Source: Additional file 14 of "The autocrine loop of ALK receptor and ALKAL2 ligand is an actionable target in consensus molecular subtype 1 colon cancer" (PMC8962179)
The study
The authors grow human colorectal cancer cell lines of different molecular subtypes, in monolayer and as 3D spheroids, and test what inhibitors of the receptor tyrosine kinase ALK, such as crizotinib, do to them.

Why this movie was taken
It is one of six time-lapse files (10 to 15) from the IncuCyte live-cell imaging of spheroid cultures, most likely LoVo cells (subtype CMS1), seeded over 0.6% agar so that they do not attach. Brightfield is grey. Green is a fluorescent reporter added at seeding: either Cytotox Green (cytotoxicity) or Caspase-3/7 Green (apoptosis); which one is not stated for this file. It is also not stated whether this well is an untreated control or received crizotinib (50 to 1000 nM in the series). Single panel, field 1.75 x 1.29 mm, scale bar 400 µm. The printed clock runs from 0 to 7 d 16 h, about 4 h per frame (the text says every 6 h for 4 days).

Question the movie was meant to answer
How do the cells and any groups they form change in size and in green signal over time in this culture condition?

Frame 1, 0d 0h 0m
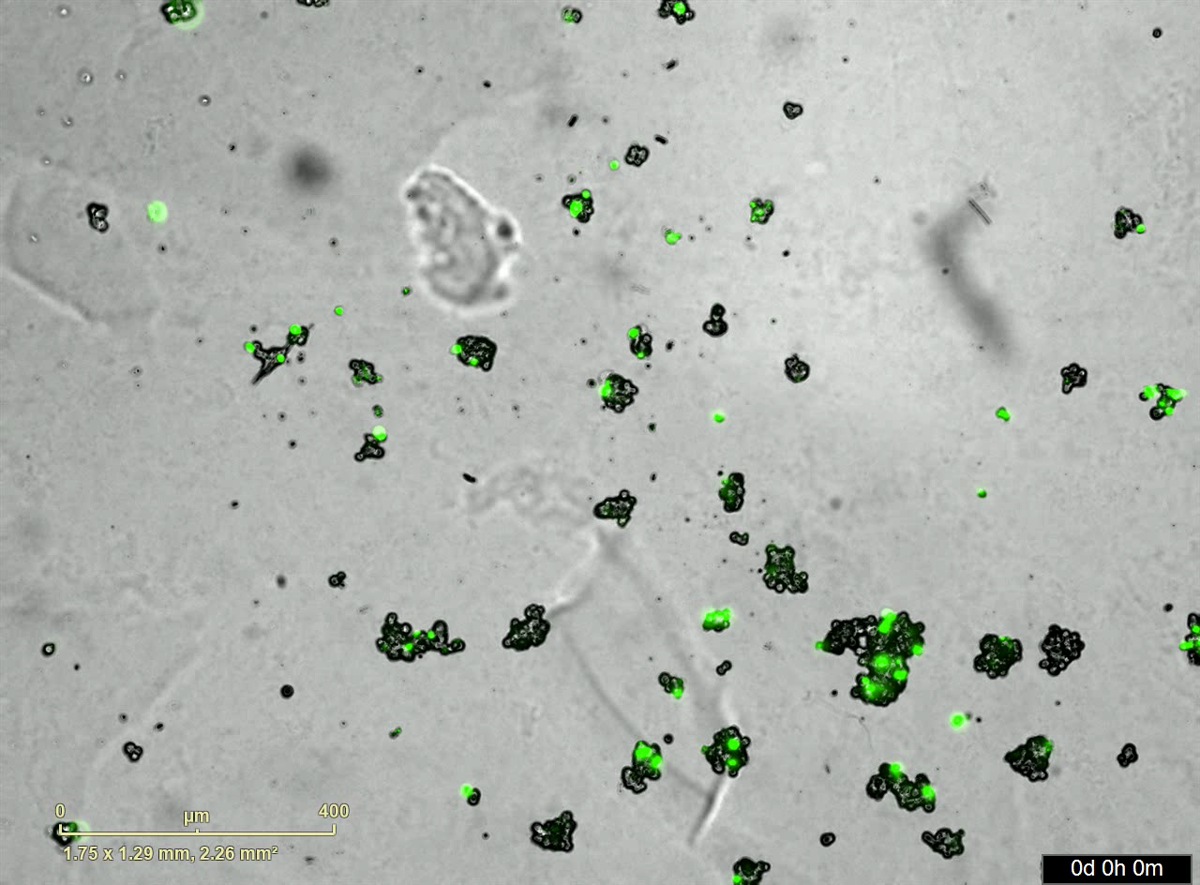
Colon carcinoma cells, probably LoVo, sit on agar that gives their integrins almost nothing to grip, so they must rely on neighbours for adhesion and survival signals. In such cultures, epithelial tumour cells normally join through E-cadherin, compact and divide into spheroids, while isolated cells risk detachment-induced death (anoikis). Crizotinib would test whether signalling from ALK, or from its other targets such as MET, sustains that survival, but this well's treatment is unknown. The reporter marks dying cells either way: Cytotox dye lights DNA once the membrane leaks, whereas the caspase substrate releases a DNA dye when executioner caspases cut it, usually earlier.

At time zero the cells are already in scattered groups, from pairs to a clump about 150 µm across, besides a few singles. They were probably seeded as incompletely separated clusters or met before imaging began. Individual rounded cells still bulge from the knobbly outlines, so the groups are aggregates rather than compacted spheroids. Many groups carry one or several strongly reporter-positive cells, as do some singles, while most cells are negative or faint. This early death probably reflects harvesting and dissociation rather than drug, and sets the baseline for later change.

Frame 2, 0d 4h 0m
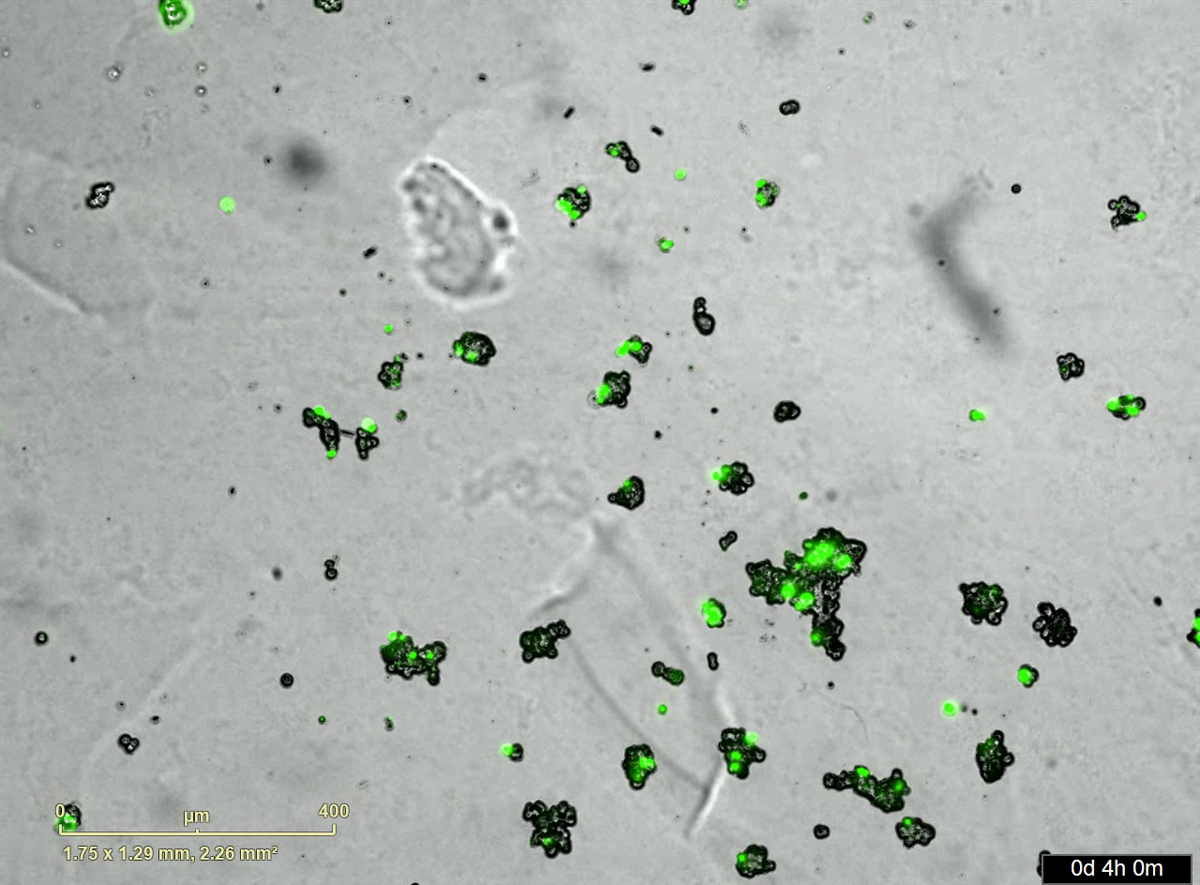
The colon carcinoma cells are beginning to enlarge their groups by collision and adhesion, since division could hardly add this much in four hours. The largest clump has turned and changed shape, and the separate group that lay beside it is gone, while the clump now carries an extra lobe and spans nearly 200 µm; the two most likely merged. Elsewhere, one irregular group has moved close to a neighbour, although the frames do not show that they have joined. With little grip on the agar, whole groups and single cells shift and rotate, probably carried mainly by the medium, and E-cadherin is a likely glue on contact.

The merged clump still has lobes and bulging round cells, so adhesion has not yet led to compaction. Reporter-positive cells remain scattered at roughly the starting level. Their different positions within groups may reflect rotation, so there is no clear new wave of death.

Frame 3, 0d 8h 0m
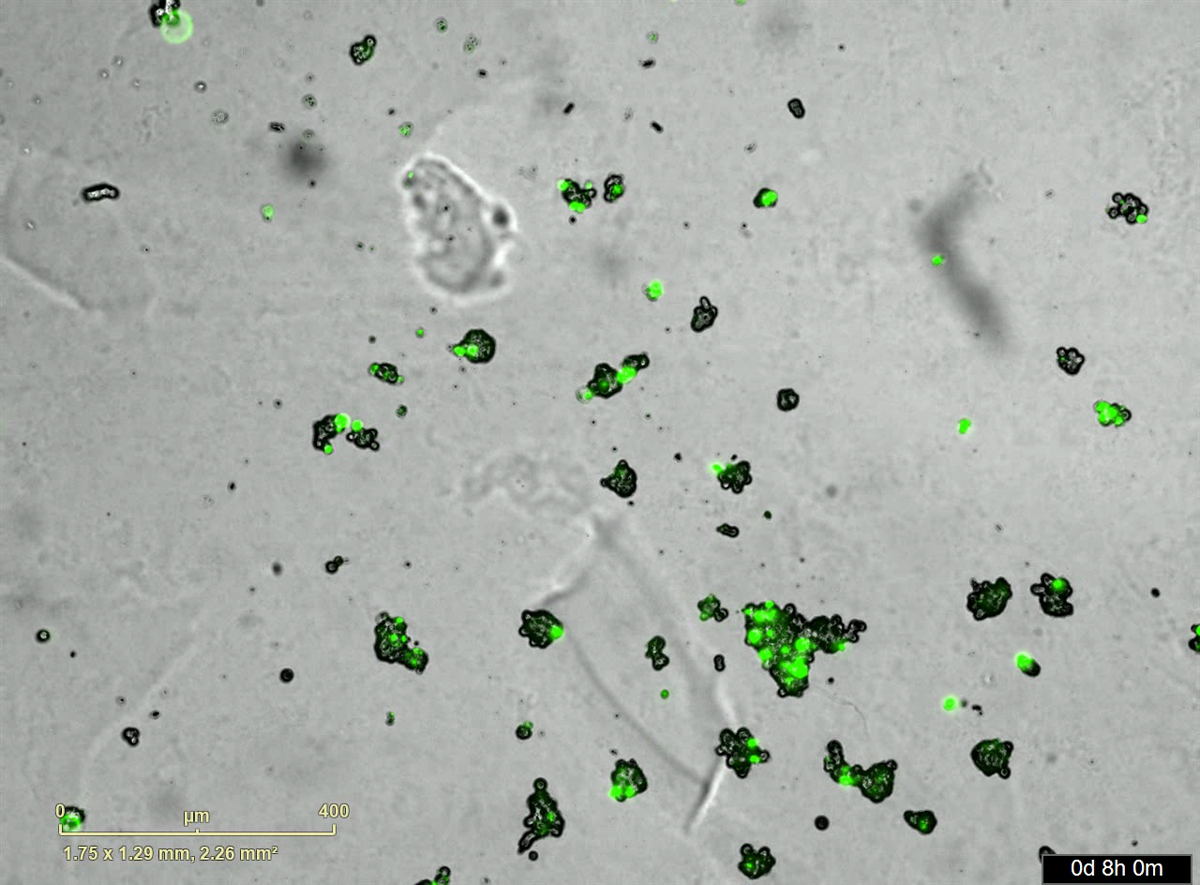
The carcinoma cells are moving from simple collision toward early compaction, probably as contacts strengthen and cortical actomyosin pulls neighbours together. The largest clump has turned and drawn its straggling lobes into a broad triangular body with one side arm, so it spans slightly less although no large piece is seen leaving. Several smaller groups also have smoother, less knobbly outlines, while others remain loose rosettes of round cells. Aggregation continues too: two neighbouring groups that were separate at 4 h now touch, with a reporter-positive cell at their junction.

The large clump shows more separate reporter-positive spots, which could mean new deaths, but its rotation may have exposed cells already labelled. Some groups carry bright cells at their edge beside a smooth, mostly negative body, which would fit living cells tightening contacts and excluding dying ones, though no shedding is seen. Elsewhere labelling changes both ways, so widespread death is not evident.

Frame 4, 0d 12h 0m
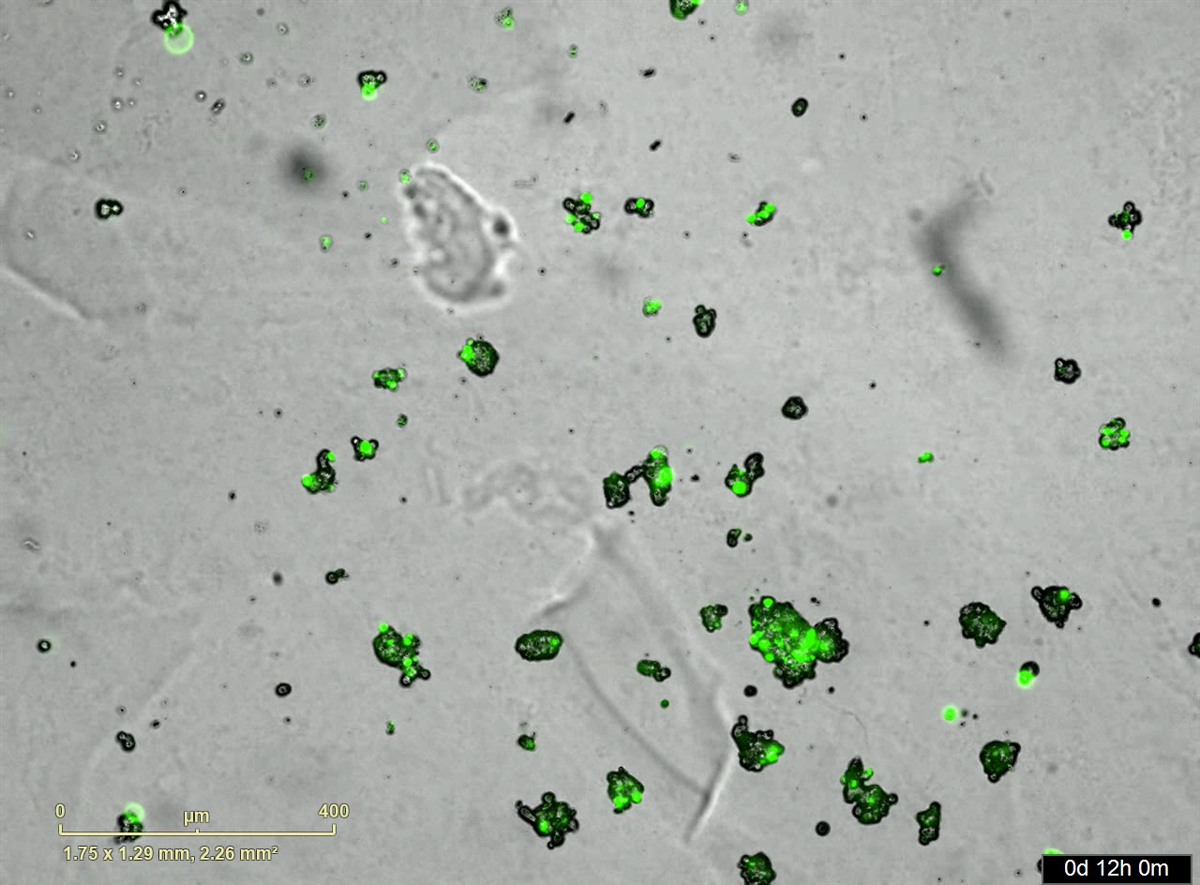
The carcinoma cells are continuing both steps of spheroid building, collision and compaction, and the second now shows more clearly. In the largest clump the straggling side arm has shortened into a rounded lobe against a broader body, so the clump spans less. Contractile cortices and widening cell-cell contacts probably drive this, as in other epithelial aggregates. Another group has become a smooth oval. Most likely the pair that touched at 8 h, with the labelled cell at its junction, has closed up, drifted about 150 µm and met a third group through a narrow bridge of cells, so one body is tightening an old contact while making a new one. Not every encounter holds: two groups that lay almost touching have moved apart.

Death remains local. One small group gained a bright cell, by new death or by picking up a dying one, while the oval lost its bright edge cell, which fits shedding, though none was caught. The largest clump's signal is more continuous; crowding of labelled cells during compaction could explain that without new deaths.

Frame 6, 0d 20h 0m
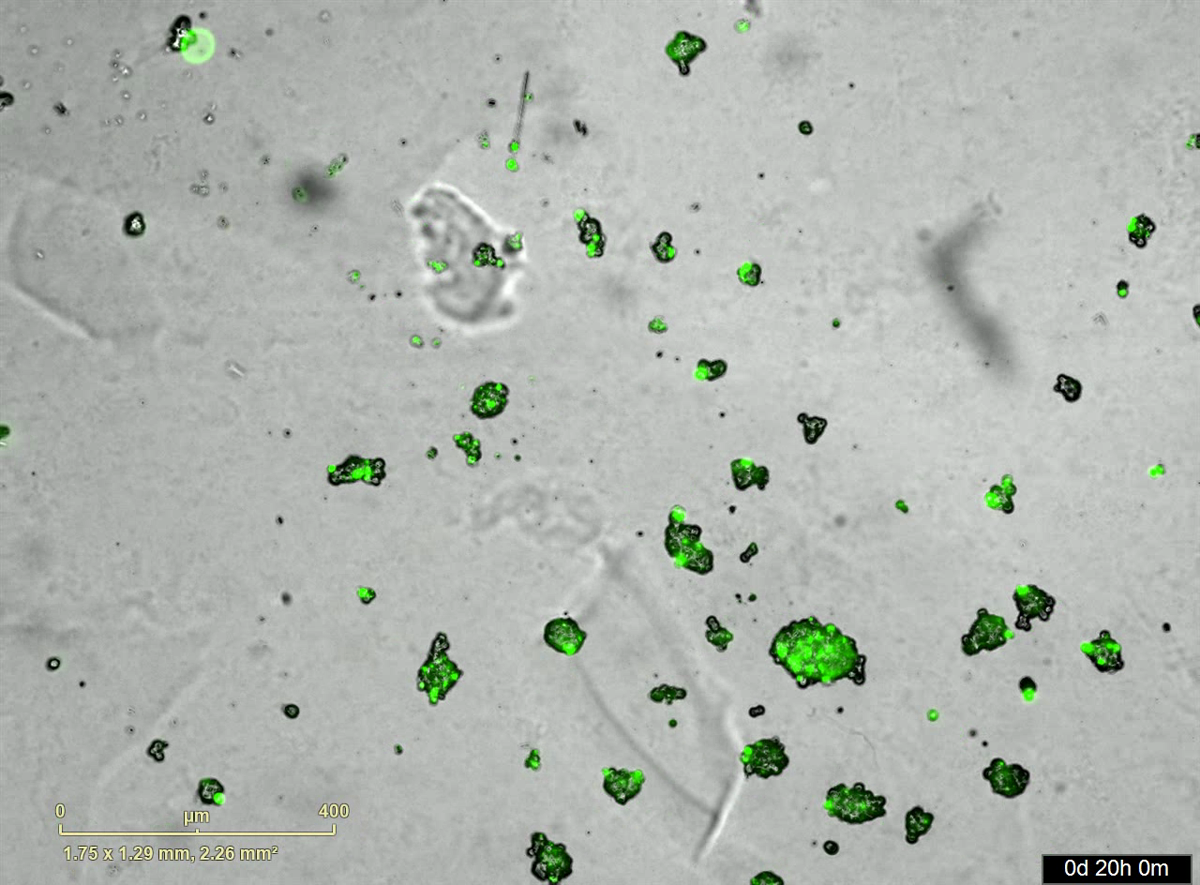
The carcinoma aggregates are now consolidating earlier contacts into real spheroid-like bodies. The largest clump absorbed its side lobe by 16 h and is a near-oval about 130 µm across by 20 h, as expected if cortical tension and adhesion minimise exposed surface. The pair bridged at 12 h has closed into one elongated body, a forked group has rounded up, and two neighbouring groups have joined, so collision still feeds growth. One round, reporter-negative cell became an attached doublet with no partner seen arriving; it probably divided, although a stacked pair tipping over would look similar.

Reporter signal now spreads across most of the largest clump, more than at 12 h. Packing and overlap of labelled cells in a thicker body could contribute, but some new death is plausible. Elsewhere labelling stays patchy, often at edges, and an isolated labelled cell has dimmed, perhaps as its DNA degrades or it drifts out of focus.

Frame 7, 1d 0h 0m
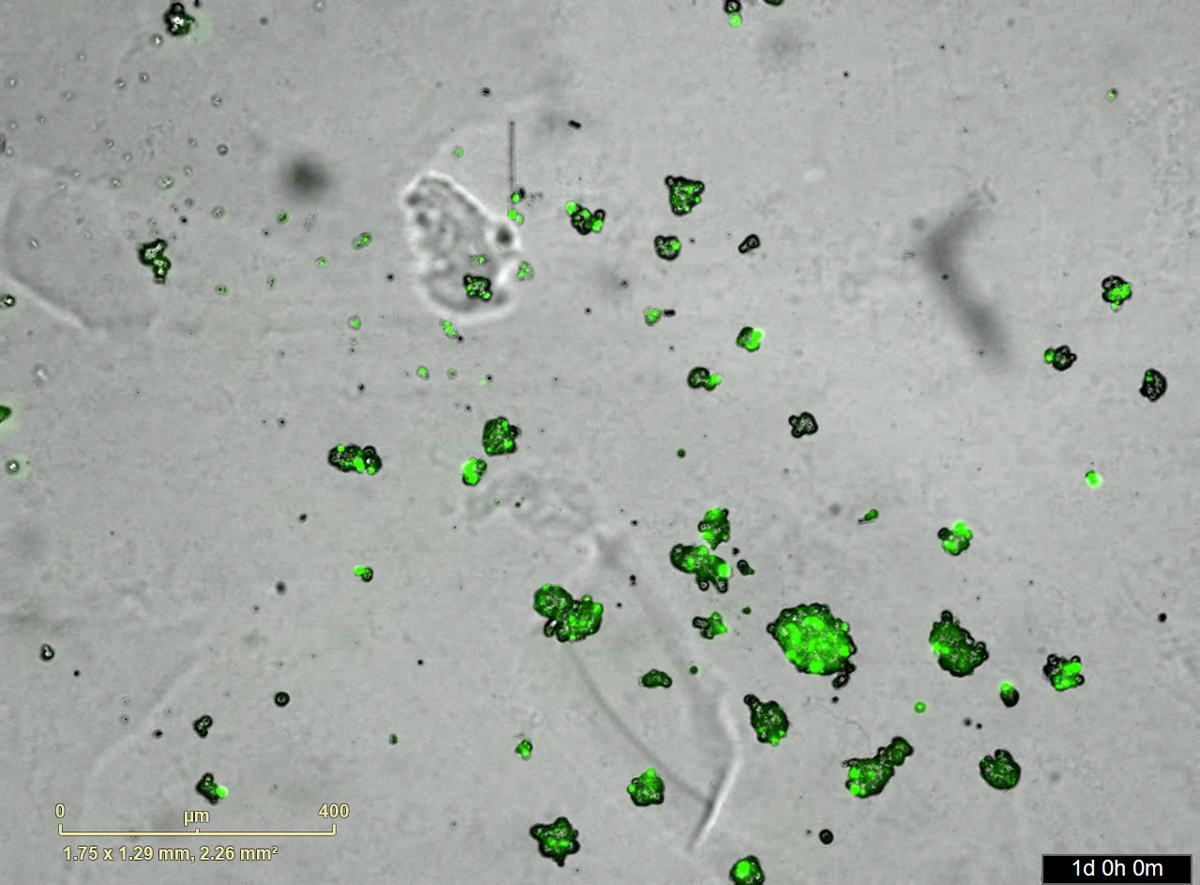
The carcinoma aggregates are growing mainly by merging with one another, faster than compaction can round the products. The smooth oval body has joined another large group, probably the elongated, many-lobed one that lay over 100 µm away and is gone from its place. Two neighbouring groups to the right of the largest clump have already closed into one body, whereas another pair below it remains joined by a narrower neck. A small group also carries a new protruding end, apparently the reporter-negative doublet that lay beside it. These stages fit quick adhesion, probably through E-cadherin, then slower cell rearrangement.

The largest clump barely grew but is somewhat rounder. Its signal remains high without a clear further rise, concentrated inside a mostly weak or negative rim. At about 130 µm across, oxygen starvation is an unlikely cause; early-dying cells trapped during aggregation, with living cells outside, is a better guess. The smaller groups are also gaining label: it now covers about a third of their area, against a seventh at 0 h, and fewer groups are wholly negative. Death may therefore be spreading gradually through many groups, although packing of labelled cells and thicker bodies must account for part of it.

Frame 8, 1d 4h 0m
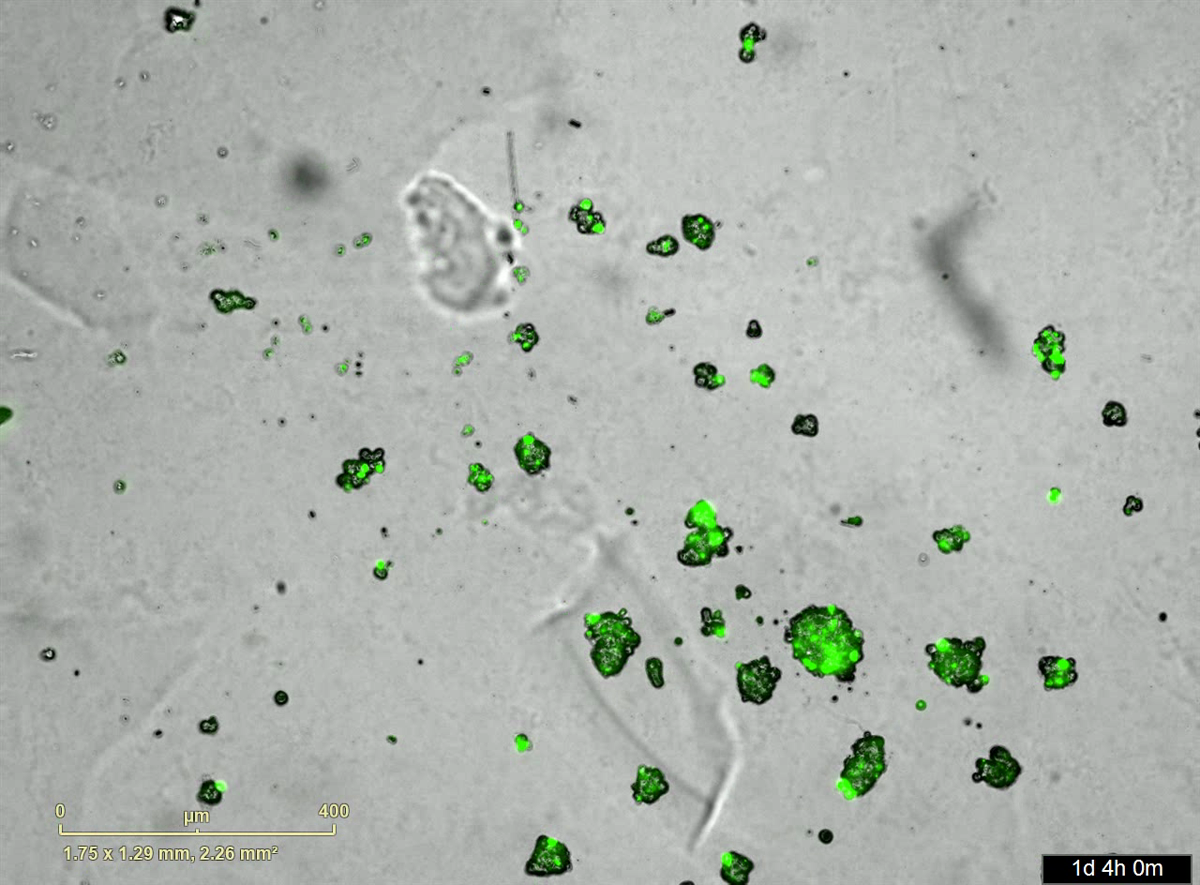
The carcinoma aggregates are now rounding up the joins made earlier, so compaction is catching up with merging. The pair below the largest clump, still necked at 24 h, has become one short, thick body, and the largest clump has taken in most of its trailing cells and is nearly circular, about 110 µm across. It spans slightly less, so tighter packing outweighs any growth by division; tension in the cells' cortical actomyosin and widening cell-cell contacts probably drive this. Collision still adds material: the two groups above the largest clump now form one lobed body, and the small doublet to its right has probably joined its larger neighbour.

Death remains uneven. One lobe of the newly joined body is now almost wholly reporter-bright, the best candidate for new local death, although rotation or overlap of labelled cells could contribute. The largest clump's brightest region has shifted toward one side without a clear overall rise, and several groups remain almost unlabelled.

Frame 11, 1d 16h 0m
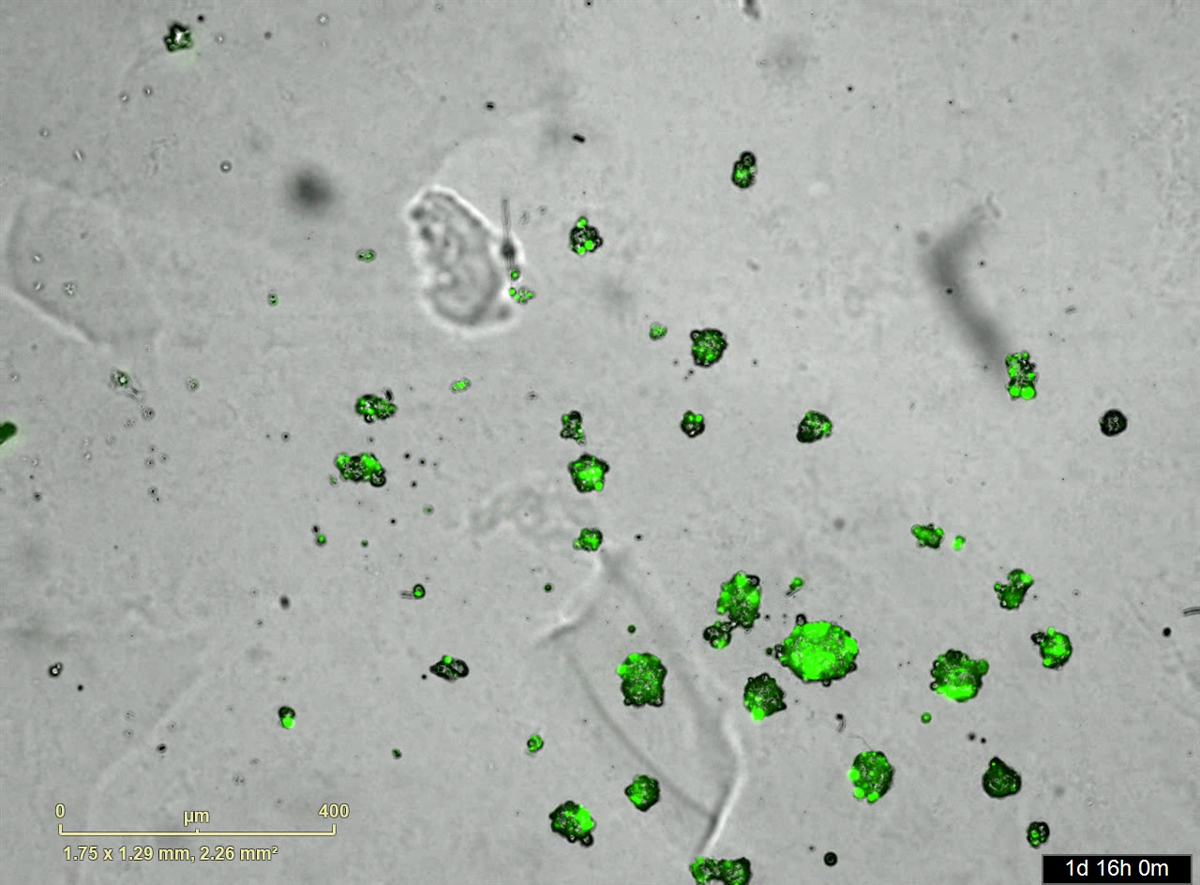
The carcinoma aggregates are still merging and compacting, and cell death seems to have risen inside the largest one before levelling off. Its reporter signal spread from one side at 28 h to most of the body by 36 h, then held at about the same level to 40 h, while the outline changed from near-circular to an oval about 115 by 90 µm. Rotation or tighter packing could exaggerate the rise, but the outline is only slightly smaller, so some new death is likely. Labelled cells trapped early cannot easily explain it alone. Weakly labelled cells persist at the rim, and one neighbouring aggregate stays mostly negative, so the death is uneven and its cause, drug or otherwise, is unresolved.

Adhesion and rounding continue: a reporter-positive group and a negative one touched by 36 h and formed one compact body by 40 h, so labelled cells can be carried into living aggregates. The bright lobe I flagged at 28 h was only patchily labelled by 32 h as its body rounded, which weakens the case for new death there.

